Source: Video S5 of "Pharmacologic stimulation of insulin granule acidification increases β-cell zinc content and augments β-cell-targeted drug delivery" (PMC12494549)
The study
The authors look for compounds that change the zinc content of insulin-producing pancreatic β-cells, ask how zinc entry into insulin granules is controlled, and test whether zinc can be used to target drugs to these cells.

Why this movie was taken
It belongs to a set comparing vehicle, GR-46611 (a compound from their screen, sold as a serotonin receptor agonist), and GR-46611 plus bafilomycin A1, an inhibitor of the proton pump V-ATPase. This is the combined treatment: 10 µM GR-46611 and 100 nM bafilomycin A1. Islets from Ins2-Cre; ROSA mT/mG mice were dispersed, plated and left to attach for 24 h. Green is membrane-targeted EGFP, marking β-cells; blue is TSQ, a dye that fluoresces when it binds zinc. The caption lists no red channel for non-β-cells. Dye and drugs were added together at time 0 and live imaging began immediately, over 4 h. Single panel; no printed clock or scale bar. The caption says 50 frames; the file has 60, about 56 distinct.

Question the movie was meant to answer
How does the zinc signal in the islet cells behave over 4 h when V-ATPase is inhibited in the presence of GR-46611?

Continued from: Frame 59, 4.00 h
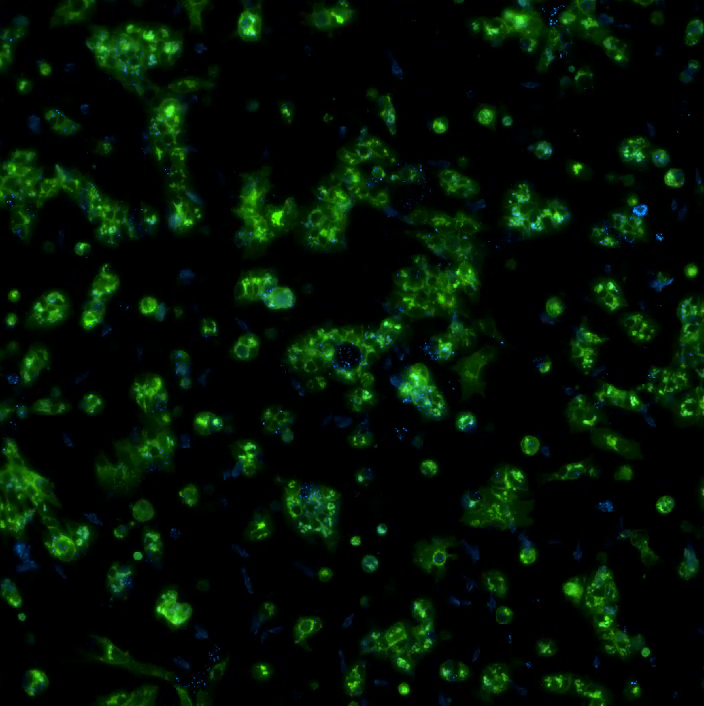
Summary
Β-cells concentrate zinc in insulin granules; in other work, ZnT8 is a zinc/proton antiporter (PMC7428307), so V-ATPase should power loading. With that pump inhibited in the presence of GR-46611, the cells showed a transient TSQ signal. It was faint at 0 h, rose continuously in β-cells and EGFP-poor cells, peaked at about 0.9–1.0 h, and was already falling at 1.10 h except in the most zinc-rich island. The fall was fastest by 1.38 h, with haze lost before puncta; β-cell signal was about 30% of its peak at 2.48 h and 20% at 4.00 h. Early dye loading probably explains much of the rise, since vehicle-treated cells brighten similarly. Bleaching from routine imaging is unlikely to explain the fall, because signal in the vehicle and GR-46611-alone movies keeps rising to 4 h. Zinc leak without reloading fits, but loose round bodies and EGFP-poor cells dimmed too, so altered TSQ retention or general toxicity is possible. Focus drift complicates the late puncta. β-cell islands kept their EGFP and contacts, arguing against widespread lysis, although EGFP moved increasingly into intracellular clumps.

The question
With V-ATPase inhibited in the presence of GR-46611, TSQ-accessible zinc signal rises for almost an hour, peaks, then declines without recovering. The frames at 0.00, 0.28, 0.55 and 0.76 h show the rise, 1.10 and 1.38 h the turn, and 2.48 and 4.00 h the loss, leaving scattered puncta. Beside the companion movies, which rise throughout, this shows that the combined treatment is associated with loss of sustained accumulation, as expected if zinc loading needs a proton gradient. Because vehicle-treated cells also accumulate signal, the movie doesn't show that bafilomycin blocked an effect specific to GR-46611. Without bafilomycin alone, known display scaling and replicate dishes, it can't separate zinc loss from drug effects on TSQ or toxicity.

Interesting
1. Membrane EGFP shifts from fine cell outlines at 0 h to bright intracellular clumps, starting within about half an hour and obvious by 1.93 h. Endocytosed membrane probably accumulates in lysosomes that can't degrade it, with less acid quenching; I am fairly confident of the shift, less of the cause, because bright TSQ masks EGFP in the companion movies. LAMP1 staining, a pH-insensitive membrane tag and bafilomycin alone would test this.

2. Compact β-cell islands reach stronger TSQ signal than flattened, spread β-cells and, in the most zinc-rich one, peak later, still rising at 1.10 h. Spreading cells may have lost granules as they dedifferentiate, but thickness alone could explain the brightness and slower penetration the delay; my confidence is moderate to low. Insulin, ZnT8 and MafA staining, with TSQ normalised to cell volume, would help.

3. Loose round bodies brighten and fade in step with the attached cells, yet stay bright to 4 h in the vehicle and GR-46611-alone movies, so their fading probably reflects the treatment. Irregular or spindle-shaped, EGFP-negative objects then appear between islands by 2.48–4.00 h. Some settled cells may be alive and spreading, contrary to my dying-cell reading, or focus drift may reveal fibroblasts or debris. I am unsure; frequent z-stacks with viability, macrophage and fibroblast markers would distinguish these.

